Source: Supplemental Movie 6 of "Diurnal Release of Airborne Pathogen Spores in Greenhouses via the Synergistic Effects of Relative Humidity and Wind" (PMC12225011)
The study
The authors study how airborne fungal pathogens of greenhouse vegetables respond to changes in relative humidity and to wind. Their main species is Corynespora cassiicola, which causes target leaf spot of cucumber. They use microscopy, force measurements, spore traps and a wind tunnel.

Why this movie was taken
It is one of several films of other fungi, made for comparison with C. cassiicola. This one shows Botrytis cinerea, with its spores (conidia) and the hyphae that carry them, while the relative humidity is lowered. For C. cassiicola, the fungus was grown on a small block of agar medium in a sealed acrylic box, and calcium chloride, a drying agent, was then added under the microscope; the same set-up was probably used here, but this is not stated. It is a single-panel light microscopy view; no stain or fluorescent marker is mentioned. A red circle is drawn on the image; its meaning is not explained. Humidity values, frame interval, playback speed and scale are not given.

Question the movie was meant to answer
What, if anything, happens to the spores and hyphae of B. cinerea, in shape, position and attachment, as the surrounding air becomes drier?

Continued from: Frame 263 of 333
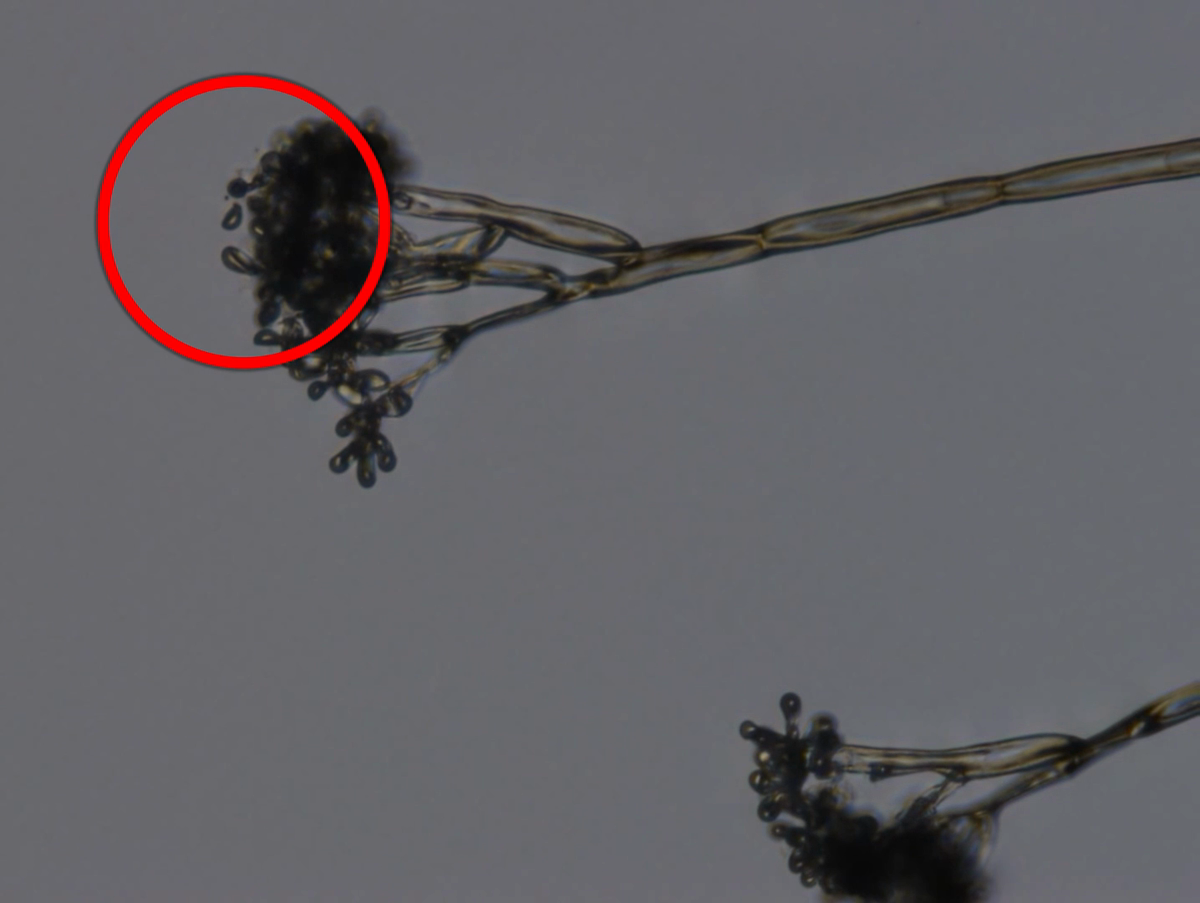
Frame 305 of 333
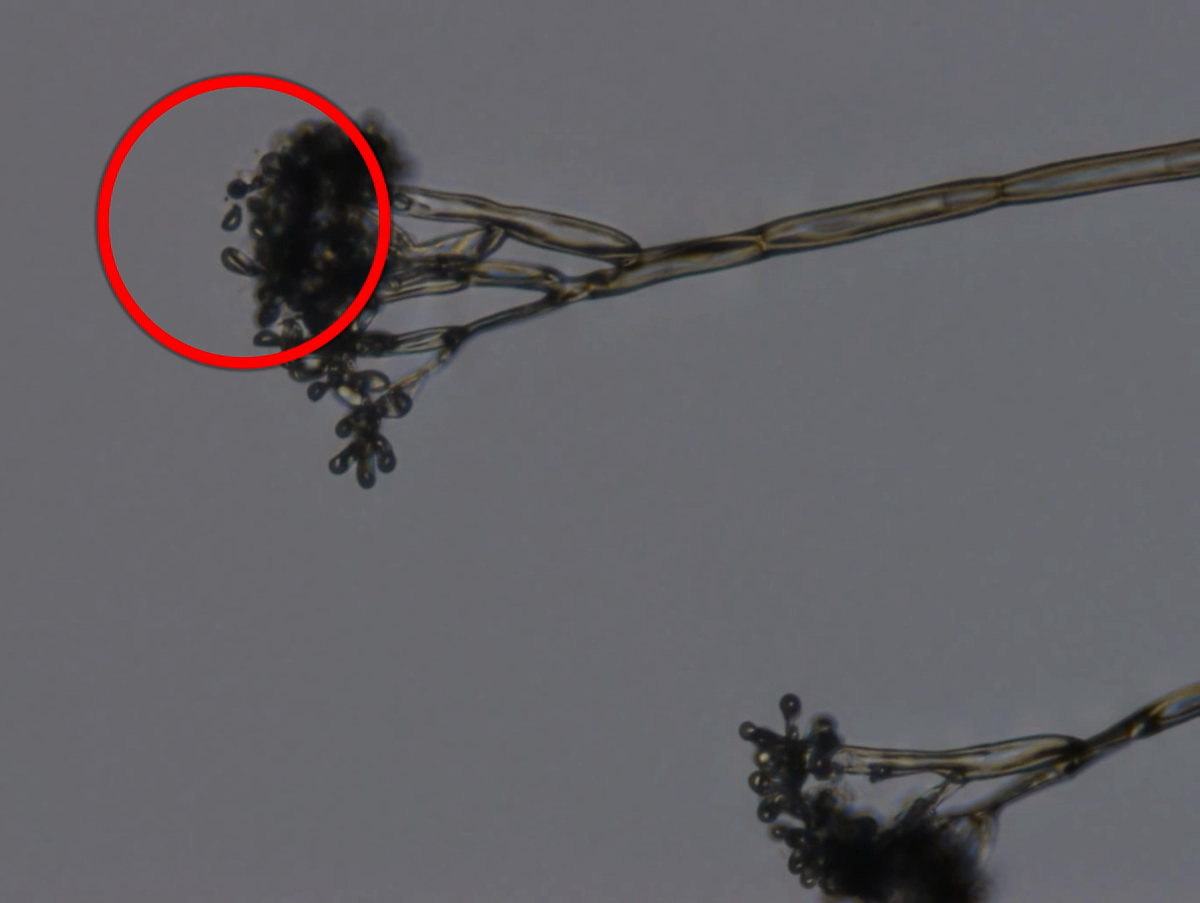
The fungus stays in its dried state, with no visible change in carriers or spores. The folds in the branches and the hollows between the main stalk's septa keep their outlines, as do the conidia of the rosette and both heads. This second quiet stretch makes a near balance between the walls and the surrounding air more likely, though humidity that has simply stopped falling would look the same. Nothing springs back either, so there is no sign of rehydration.

The isolated oval conidium also holds its position, with open background between it and the head. A steady position does not show that it is still attached. It may have come loose and be resting against a chamber surface, which the movie does not show directly, or an out-of-focus denticle may still hold it. The other followable edge spores remain with their heads, although their denticles are not resolved. With the stalks now still, little internal motion remains to shake them loose.

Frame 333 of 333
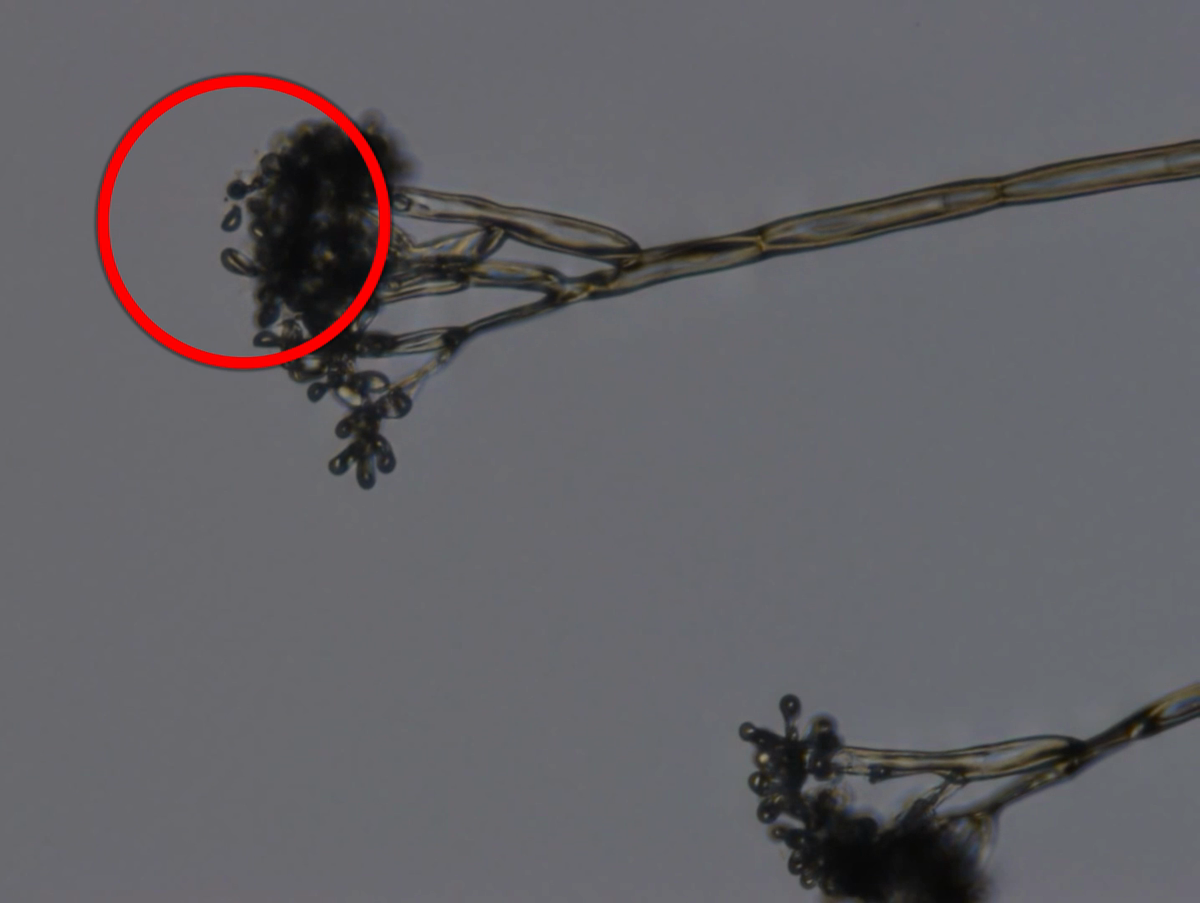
The fungus ends the movie in its dried state, with no visible change in carriers or spores over this last interval. The branch folds, the hollows between the main stalk's septa and the conidia at the edges of both heads keep their outlines and positions. This third quiet stretch fits walls close to water balance with the air, though a humidity that has stopped falling remains possible.

Taken together, drying first removed the surface droplets, then flattened the carrier cells, with the branches caving in from their tips inward, and narrowed some conidia. As the carriers shrank, the main head withdrew from one oval conidium at its outer edge, which still stands alone. This was probably a passive release: retreating carriers parted from a spore held in place, perhaps by a chamber surface, instead of throwing it off. An unseen denticle cannot be excluded. Most followable conidia stayed with their heads, so drying in apparently still air deformed the carriers far more than it dispersed spores. Wider release probably needs an added force such as wind or faster humidity swings, which this movie does not test; spores deep in the dark heads cannot be judged.

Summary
Botrytis cinerea lifts its conidia into the air on septate stalks held out by turgor and wall stiffness. Through about frame 49, both conidiophores kept smooth, even branches, and surface droplets persisted. By frame 61 most droplets had sunk to bristly remnants, and by about frame 78 these were nearly gone. The carrier cells then failed, probably as they lost their own water. Branches began caving in between frames 78 and 104, starting near the spore heads, and collapse reached the branch bases by frame 179. The main stalk flattened cell by cell between its septa. Conidia went from plump ovals to smaller, darker bodies with narrow bases. The heads drew back toward their stalks, and from about frames 108 to 116 a gap opened between the main head and one oval edge conidium in the circled region, then widened until about frame 179. From about frame 221 to 333 little changed, probably because the cells were near water balance with the air or the humidity had stopped falling.

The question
The movie answers the question partly. Shape is clear: frame 61 still shows rounded hyphae, whereas frame 179 shows flattened branches, a stalk hollowed between septa and shrunken conidia. Position changed modestly: upper conidia of the main head moved inward by about a third of a conidium's width between frames 78 and 104, parts of both heads blurred, and stalk courses and main fork angles largely held, with no swinging. Attachment changed for at least one spore: the oval conidium stayed almost in place while the head withdrew, and ended with open background around it. The authors caption this film as spore release, and this is the event that fits. It is probably passive parting, but an out-of-focus denticle cannot be excluded. The rosette and the other followable edge spores stayed with their heads; dense heads hide most spores. Without humidity readings, thresholds cannot be given, and whether drying weakens the remaining attachments is untested.

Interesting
1. The isolated conidium stays put while its head retreats. In the companion films of Curvularia lunata and Cladosporium cladosporioides, circled spores are likewise left in place as heads withdraw. Spores may adhere to a chamber surface, so that shrinkage of the carrier supplies the pull; in open air the same shrinkage might free fewer spores. Confidence: moderate for separation, low for surface contact. Test: repeat with heads well away from any wall, focusing through depth.

2. Main-stalk cells look wider between septa, by roughly 10 to 15% from frame 78 to 116, while the septa change little. Cells probably flatten into ribbons between rounder septa, and an oblique fold on the second stalk could mark a changed flattening plane. Confidence: moderate for ribbons, low for the plane change. Test: cryo-SEM or confocal cross-sections at stepped humidities.

3. Conidia narrow most toward their bases; the lowest rosette spore loses about a fifth of its width there by frame 179. The base wall may be weaker, or shrinkage may simply reveal the denticle. This could alter the force needed for release. Confidence: moderate for narrowing, low for cause. Test: high-resolution imaging, then detachment force on moist and dried spores.

4. Some droplets show fine lines or bristles before or during collapse (frames 44 and 61), then nearly vanish. A wrinkling surface film or exuded solutes could explain this; other moulds exude droplets carrying metabolites, some with surfactant activity (PMC7762365). Confidence: low. Test: analyse droplet chemistry; dry stalks with droplets removed.

